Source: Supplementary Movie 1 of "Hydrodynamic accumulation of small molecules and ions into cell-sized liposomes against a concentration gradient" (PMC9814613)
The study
The authors hold preformed, protein-free liposomes (POPC, POPG and cholesterol, 9:1:1; average trapped diameter about 12 µm) in a PDMS and glass trapping device, pass solutions of small fluorescent molecules over them under pump-driven flow, and measure fluorescence inside and outside the liposomes.

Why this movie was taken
It examines the hydrodynamic conditions in an occupied nest, meaning a trapping microstructure (the large circular structure) holding a liposome. No living cells are present. Liposome membranes carry Texas Red DHPE (red). The green objects are 1.00 µm fluorescent microbeads, diluted in 1 mM fructose solution and used as flow tracers. Liposome supply was shut off before the beads were introduced at 40 µL per hour. Camera exposure was 300 ms; the authors call the images stroboscopic, because bead density was low and flow fast. Single panel; the device walls are also visible. Channel height about 16 µm. Frame interval not stated. Scale bar 50 µm.

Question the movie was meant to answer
What is the flow field like in a nest occupied by a liposome?

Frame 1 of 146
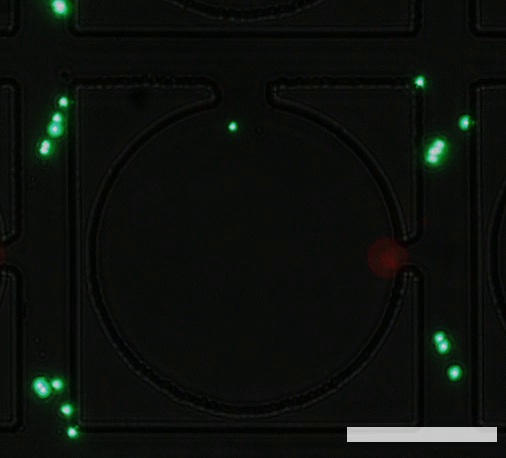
The system is a lipid vesicle held by flow in a microfluidic trap, with no proteins or living cells. A fluid bilayer of POPC, POPG and cholesterol, marked by Texas Red DHPE, encloses an aqueous lumen. The nest is a chamber about 100 µm across, with a wide opening at the top, onto a cross-channel, and a narrow gap on the right, onto a side channel. In hydrodynamic traps of other designs, flow carries a particle into the empty site, and the seated particle then raises the site's resistance so that later flow is diverted past it [PMC4661846].

Here one liposome, roughly 14 µm wide, already sits against the gap, which is about 8 µm. It therefore probably spans most of the 16 µm channel height. Its brighter inner patch, toward the gap, could be extra or folded membrane, a nested vesicle, or a bulge into the opening; this frame cannot say which. Texas Red also marks the outlet gap of the neighbouring nest, so that nest probably holds a liposome too.

The beads will test whether the seated liposome plugs the outlet, leaving the nest nearly stagnant, or whether fluid still leaks past it and bathes its surface. That matters for how solutes reach the membrane. One bead lies just inside the wide opening and the others lie in the side channels. Its round, unstreaked image suggests little movement during the 300 ms exposure, but only later frames can separate slow drift from sticking.

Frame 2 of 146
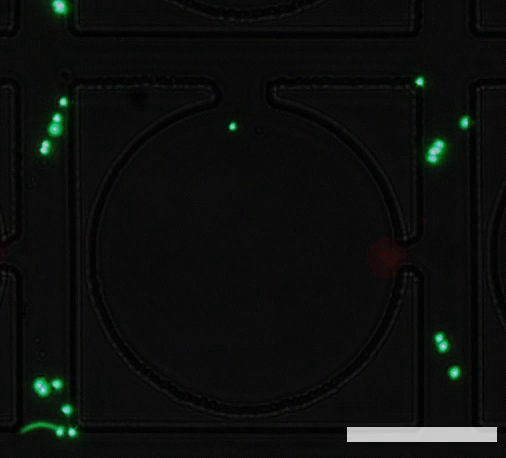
Fluid is moving outside the nest: a bead has left a curved streak about 13 µm long where the lower cross-channel meets the left side channel. If it moved for the whole exposure, that is roughly 40 µm/s, and more if it stopped partway. The path bows into the mouth of the side channel, as streamlines do at a junction. A new round bead sits at the end of the streak, beside one already at the nest block's corner. The likeliest reading is a bead that came along the cross-channel from the left and stuck there.

The other beads kept their places, including those in the side channels, so they are probably adhered and do not report flow. This weakens the earlier inference from the bead inside the nest: its stillness could be sticking rather than stagnant fluid. The liposome stays seated at the gap; its Texas Red signal halves, but the stuck beads dim at the same step, so this is probably a change in illumination or display and does not show membrane loss.

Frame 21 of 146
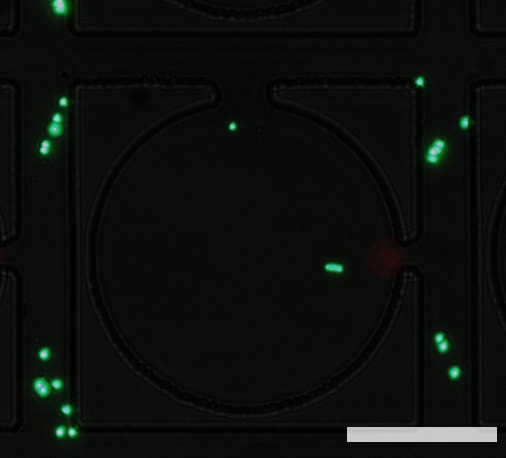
The occupied nest is not stagnant: fluid still crosses it toward the gap where the liposome sits, and some of that fluid has just left the neighbouring nest. In frame 14 a bead streaks out of the neighbour's gap, so it has passed the liposome there. What is very probably the same bead climbs the left side channel in frame 15 at about 35 µm/s, then sweeps through this nest's opening in frame 16 at roughly 70 µm/s. Inside it slows to about 7–12 µm/s and curves from the opening toward the outlet over frames 17–21, ending about 11 µm from the membrane. The slowing fits the same flow spreading from an opening about 18 µm wide into a chamber about 100 µm wide.

Because water cannot accumulate in the nest and barely crosses a bilayer at this rate, it probably leaks between the rounded liposome and the gap's walls or corners, bringing fresh solution to the membrane. The liposome holds its place.

Outflow from the neighbour also runs the other way: in frame 7 a bead moves down the left side channel and lodges there by frame 8. A streak about 79 µm long in the lower cross-channel in frame 12 implies roughly 250 µm/s, far faster than the nest interior. The bead near the opening stayed still throughout, so it is stuck, not evidence of stagnation.

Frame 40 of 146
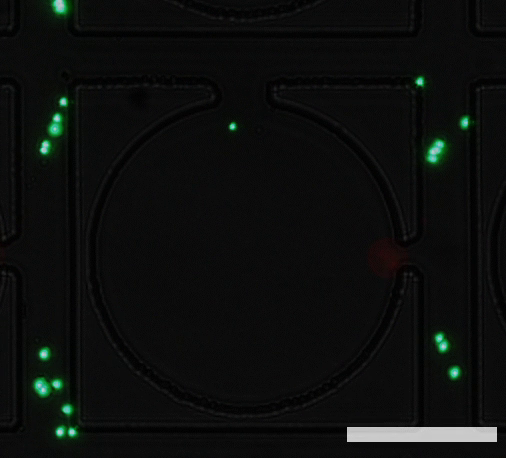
The seated liposome does not seal the outlet: a 1 µm bead slips past it and out of the gap within one exposure. In frame 22 the bead is almost motionless beside the membrane, as if briefly held there or slowed by its surface. In frame 23 its streak runs continuously from the liposome's edge, across the liposome's outline, through the gap and into the side channel. It spans more than 20 µm, so the bead averaged at least 70 µm/s. The streak is dimmest in the throat of the gap, where fluid squeezed through a narrow passage should move fastest, and broad over the liposome, so the bead also left focus. A bead crossing the liposome's outline cannot be in its lumen, so it probably passed above or below the membrane, where a rounded vesicle leaves room near the floor or ceiling.

The same bead then climbs the right side channel in frame 24 at about 35 µm/s and bends into the upper cross-channel, away from the nest's inlet side, in frame 25. Outflow therefore rejoins the cross-channel stream downstream of the inlet.

No moving bead appears in frames 26–40, which fits sparse tracers. The liposome keeps its size and position, so it tolerates both the drag and a passing bead.

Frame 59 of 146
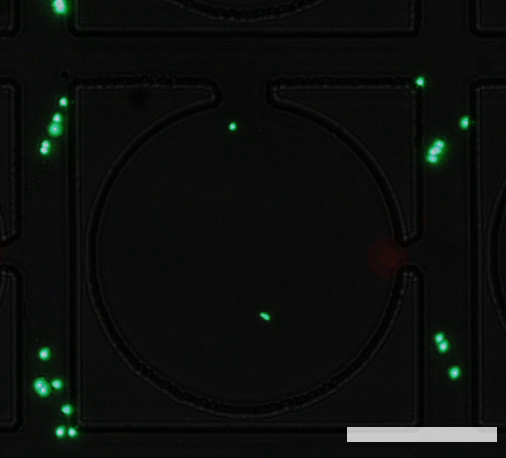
The occupied nest carries a broad, smooth through-flow that spreads across the chamber and then turns back toward the liposome. The bead tracing it very probably came from the neighbouring nest: a thin streak crosses that nest's gap in frame 42, climbs the left side channel in frames 43–45, and enters here in frame 46 beside the stuck bead at about 30 µm/s. It slows to about 6 µm/s by frame 49 and to a few µm/s in mid-chamber, swinging through the side away from the outlet and below the liposome's level. By frame 59 it has turned toward the outlet side, still about 45 µm from the liposome. It never loops back, as expected for viscous flow that slows where the nest widens.

Much of the cross-channel stream does not enter. In frame 44 a bead runs straight past the nest's opening along the upper cross-channel, leaving a streak at least 110 µm long before it goes out of view. That implies 370 µm/s or more, over ten times the speed of the bead entering the opening two frames later. Opening and cross-channel have similar widths, so most fluid probably bypasses the nest, although bead height affects each speed.

Sustained inflow again implies leakage past the liposome, which stays seated and unchanged.

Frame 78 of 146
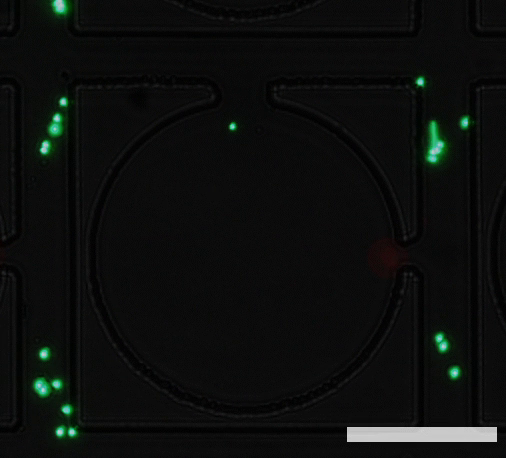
The nest works like a sink: fluid converges on the liposome from different sides, leaks past it and splits in the side channel beyond. The bead I followed earlier speeds up below the liposome to about 8 µm/s and is about 12 µm from the membrane in frame 63. In frame 64 a bead streaks outward at the mouth of the gap, very probably the same one. It then drifts down the right side channel through frame 69. Its wider, dimmer image in that channel suggests a change of height, as in passing above or below the rounded membrane.

A second bead repeats the crossing by the other branch. A bead climbs the left side channel in frames 70–71 and is swept along the upper cross-channel into the opening in frame 72, a path of about 70 µm at roughly 240 µm/s on average. It slows to about 8–11 µm/s inside (frames 73–75), then quickens to about 17 µm/s close to the membrane in frame 76. In frame 77 a streak lies in the right side channel above the outlet, and by frame 78 it has moved further up. The timing leaves little room for a different bead, although the gap itself was crossed between exposures.

Fluid thus accelerates toward the gap after spreading in the chamber. The liposome stays seated, unchanged.

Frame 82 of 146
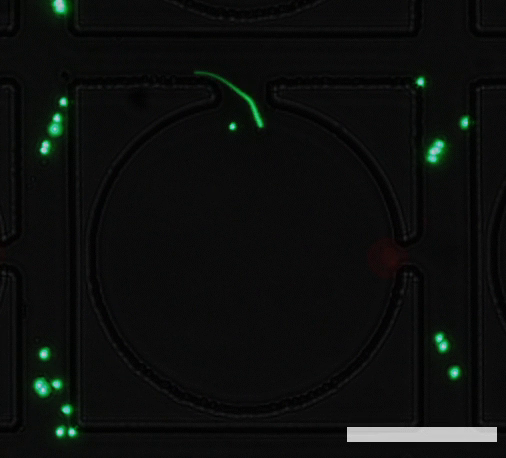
The nest keeps drawing fluid in through its wide opening, and that fluid slows as the chamber widens. In frame 82 a bead traces about 30 µm from the upper cross-channel round the corner into the nest, averaging roughly 100 µm/s. Its streak is faint outside and brighter inside, as expected if the bead slowed within the exposure, although a change of focus could contribute. Sustained inflow still requires leakage past the liposome, which stays seated and unchanged.

Two shorter streaks in the left side channel, in frames 80 and then 81, imply about 30–40 µm/s. They are very probably the same bead moving up that channel before entering the nest, because frames 70–72 show the same route step by step. Both lie close to the wall with the neighbouring nest's outlet, where viscous drag would slow them. Fluid released by the neighbour, or coming up its side channel, therefore again supplies this nest.

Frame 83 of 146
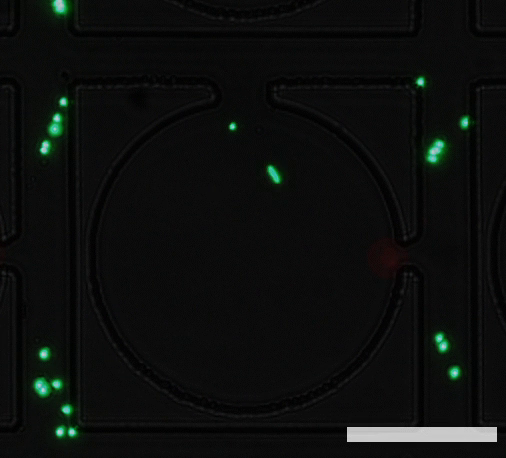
The fluid entering the nest loses speed within a short distance and begins turning toward the outlet where the liposome sits. The bead that swept in at about 100 µm/s is very probably the one now roughly 17 µm further in. Its streak, corrected for bead size, is only about 4 µm, or 12–14 µm/s, so it has slowed seven- to eightfold. The streak is short and bright, as expected when a slow bead spreads its light over fewer pixels, which makes slowing a better explanation than focus for the brightening in the last frame. Some loss of speed may still come from the bead's height in the channel.

Continuity explains the slowing: the same flow passes an opening about 18 µm wide, then fans out across a chamber about 100 µm wide. The path has also tilted toward the liposome, still about 45 µm away, consistent with a leak at its gap drawing fluid across the nest. The liposome stays seated and unchanged, in gentle flow rather than the inlet jet.

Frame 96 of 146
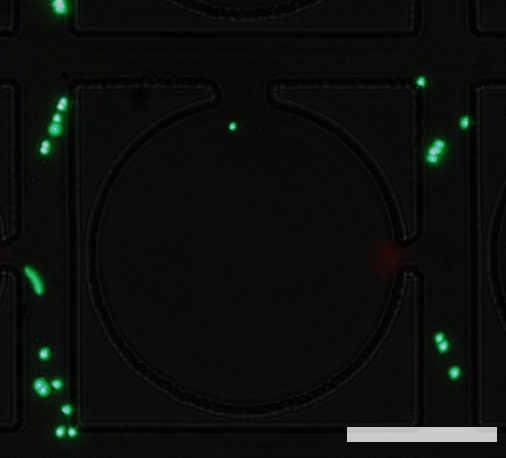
The fluid crossing the nest very probably leaks past the liposome, then rejoins the upper cross-channel. The bead that slowed near the inlet curves toward the membrane, still at about 10 µm/s in frame 85, and lies within about 8 µm of it in frame 86, moving faster. By frame 87 it has left the nest, and a single streak of about 30 µm/s lies beyond the gap, some 20 µm up the side channel. In frame 88 a streak leaves that channel's upper end and bends into the cross-channel, heading away from the inlet. The crossing of the gap falls between exposures, but the sequence matches the bead caught passing the liposome in frame 23. The liposome stays seated and unchanged.

The neighbouring nest, probably also occupied, behaves the same way. A bead streaks out of its gap in frame 93, climbs the left side channel in frame 94, and has joined the cluster near that channel's upper end by frame 96. Another streak in frame 96 curves from near the outlet down the channel. Outflow therefore splits both ways, toward the two cross-channels, as it did at this nest's own outlet, which sent one bead down and others up.

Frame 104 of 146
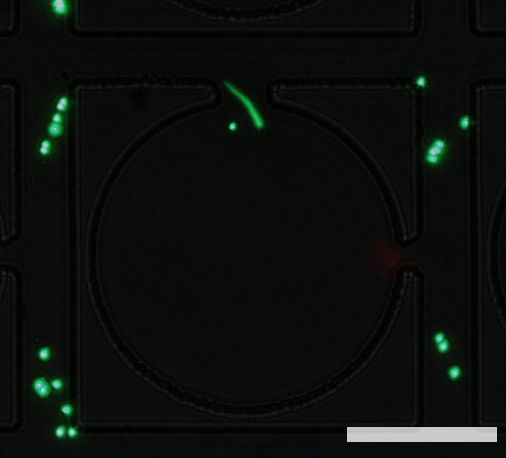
Fluid leaving the neighbouring nest splits, with one branch draining down the side channel into the lower cross-channel. A bead seen below that nest's outlet in frame 96 is probably the same one further down the channel in frames 97 and 98. In frame 99 a streak bends out of the channel's end and runs about 50 µm along the cross-channel, toward this nest's outlet side. It averages roughly 190 µm/s and fades along that stretch, as expected when a bead speeds up on joining a faster stream.

The other branch feeds the nest under study: in frame 102 a bead streaks out of the neighbour's gap, in frame 103 a streak of about 20 µm/s lies high in the same side channel, and in frame 104 a bead curves through the opening at 55–60 µm/s. This repeats frames 14–16 and 42–46, so the nests are very probably linked in series, with fluid that has passed one liposome partly supplying the next. Its brighter inner end again suggests slowing inside the nest. The liposome stays seated.

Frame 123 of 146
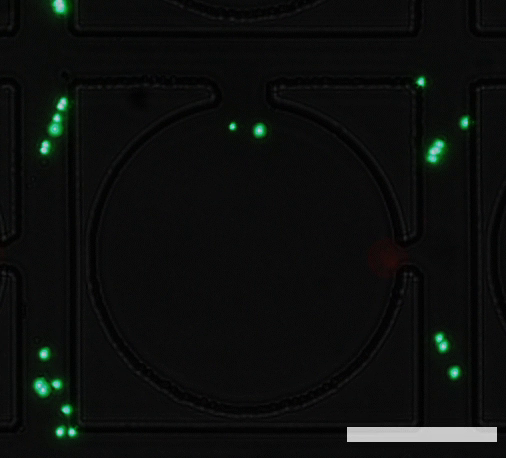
The bead that came through the opening in frame 104 has stuck just inside the nest, so it no longer reports flow. It is already still in frame 105, a few micrometres beyond the end of its streak, and it holds that spot through frame 123. If the flow had merely stopped, a free 1 µm bead should wander by more than a micrometre through Brownian motion over this many exposures, so adhesion to the glass floor or PDMS ceiling is more likely. Its image is broader than that of the older stuck bead nearby, perhaps because it sits at a different height or is a small aggregate.

This weakens my reading of frame 104: the brighter inner end of the streak may reflect braking as the bead neared a surface, not fluid slowing as the nest widens.

No other bead crosses the nest in this interval, so the flow inside is untested. Outside it fluid still moves, since a bead streaks in the side channel of the adjoining row in frame 111. The liposome stays seated, unchanged in size, with no bead visibly attached to it.

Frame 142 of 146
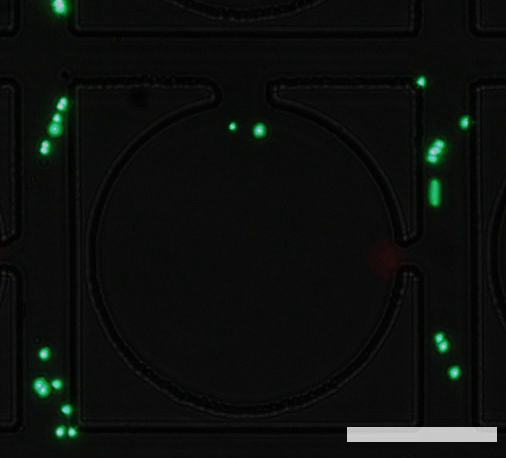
Flow through the occupied nest continues, and the two beads just inside the opening are confirmed as adhered: in frame 136 a free bead passes beside the broader one without dislodging it. The free bead enters at about 35 µm/s and slows to about 4–7 µm/s in frames 137–140 as the nest widens. It then quickens to about 18 µm/s a few micrometres from the membrane in frame 141, as fluid should when it converges on a narrow outlet.

This bead hugs the lip on the outlet side and cuts directly toward the gap, whereas one that entered farther from that lip earlier swung below the liposome. Ordered laminar flow would do this, with entry position setting each path.

By frame 142 the nest has no moving bead, and a streak of about 20 µm/s lies some 20 µm up the side channel from the outlet, much as in frames 77 and 87. This is very probably the same bead, carried past the liposome between exposures by the route seen directly in frame 23. The liposome stays seated and unchanged.

Outside, a bead from the neighbouring outlet drains down the left side channel into the lower cross-channel in frames 139–141, where other streaks reach about 200–260 µm/s. The nest itself is perfused gently by comparison.

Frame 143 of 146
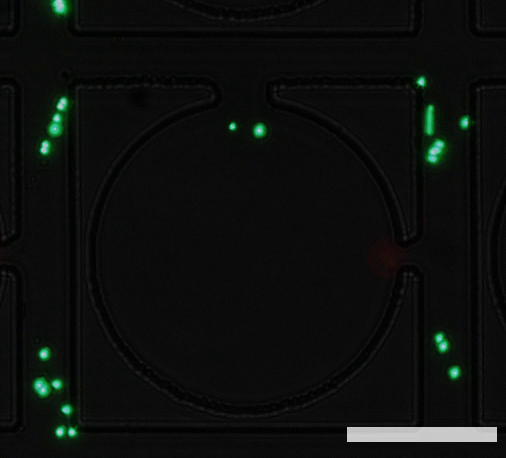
Fluid leaving the outlet region drains up the side channel, toward the upper cross-channel. The bead seen some 20 µm above the outlet is very probably the one now about 24 µm further up, leaving a streak that implies roughly 25 µm/s. At its measured 20–25 µm/s it would cover that distance in about a second. That interval also roughly fits the earlier bead that approached the liposome over frames 83–85, so one bead explains both streaks well.

This step repeats the upward route taken by beads in frames 24–25, 77–78 and 87–88, so the upward branch of the outflow is persistent, while the bead of frames 64–69 showed a downward one. The bead was within a few micrometres of the membrane just two frames ago, so it has very probably come past the liposome. It passed the adhered cluster on the side nearer the nest block without being caught. The liposome stays seated and unchanged.

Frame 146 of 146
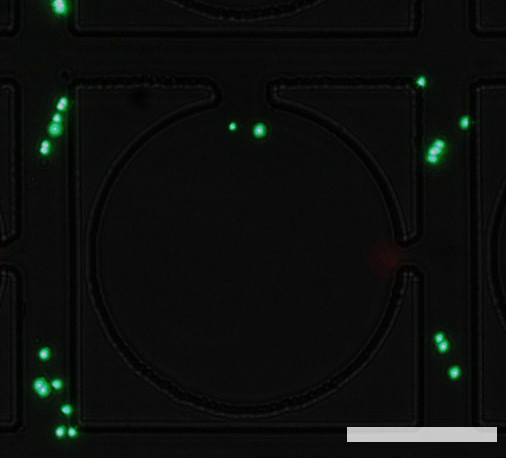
The fluid leaving beside the nest probably joins a much faster stream in the upper cross-channel. The bead climbing the side channel has gone by frame 144, so it was most likely swept off at the junction; its exit was not captured, but beads in frames 25 and 88 were seen bending from this channel into the cross-channel.

In frame 145 a different bead passes: its faint streak spans both sides of the junction, so it did not emerge from the side channel. At least 44 µm long before leaving view, it implies 150 µm/s or more. It probably runs the same way as those exiting beads, away from the nest's inlet side. The path bows away from this side channel's mouth, as it would if slow outflow from below pushed on the stream, but exchange with the channel opposite could bend it too.

The liposome ends the movie seated, with no visible change in size. Overall, the occupied nest is gently perfused, and fluid leaks around the membrane: frame 23 catches a bead passing the liposome, and four more crossed the nest and reappeared beyond the gap.

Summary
A protein-free liposome about 14 µm wide stays seated at the nest's roughly 8 µm outlet gap from frame 1 to frame 146, while fluid enters through the wide opening, crosses the chamber and leaks past it. Six free beads enter at about 30–100 µm/s (one, in frame 72, after a fast run along the cross-channel). One sticks just inside the opening. The other five slow to roughly 2–12 µm/s in the chamber, curve toward the membrane, and leave (frames 16–25, 46–69, 72–78, 82–88 and 136–143). Continuity explains the slowing, because the same flow spreads into a wider space; four of the five visibly speed up again as they near the gap.

Frame 23 catches a 1 µm bead passing the liposome: its streak runs across the liposome's outline, through the gap and into the side channel at 70 µm/s or more. The bead probably went above or below the rounded membrane. Outflow splits, with four beads going up the side channel and one down it. The neighbouring nest, probably also occupied, behaves alike, and its outflow feeds this nest (frames 14–16, 42–46, 102–104). Cross-channel streaks imply about 150 to at least 370 µm/s. The liposome shows no visible change in size. The frame interval is not stated; comparing streak lengths with steps between frames suggests roughly a second.

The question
Largely answered. The occupied nest is not stagnant: slow, smooth flow runs from the wide opening, spreads across the chamber, converges on the liposome and escapes around it, with no recirculation seen. Frames 22–25 show the whole exit of one bead, including the passage itself; the other four beads crossed the gap between exposures, so their identities are inferred from timing and position. Most fluid probably bypasses the nest along the cross-channels: in frame 44 a bead passes the opening at 370 µm/s or more, while one enters at about 30 µm/s in frame 46. Single beads at unknown heights cannot give exact shares, too few tracers pass for a full velocity map, and no empty nest in this movie shows what the liposome changes.

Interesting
First, the unstirred layer may differ around the membrane. At about 10 µm/s, a small molecule (typically about 400 µm²/s) should diffuse across one liposome radius faster than flow carries it, but at the 70 µm/s or more seen in the gap the two are comparable. The side facing the gap may therefore be rinsed best. I am moderately sure. Dye steps at several flow rates, compared with a model, would test whether this biases permeability measurements.

Second, the liposome resists being drawn through the gap while leaving a passage at least 1 µm wide. Membrane tension and a nearly fixed volume could explain this, perhaps raised by swelling in dilute medium, but the lumen's osmolarity is not given. This is a guess. Stepping flow and osmolarity while imaging the vesicle in three dimensions would test it.

Third, beads adhere to the device, yet none stays on the liposome, although one paused beside it in frame 22 before being swept on. Charge repulsion from POPG is possible, but only five beads came close, so confidence is low. POPG-free liposomes, added salt and more beads would test it.

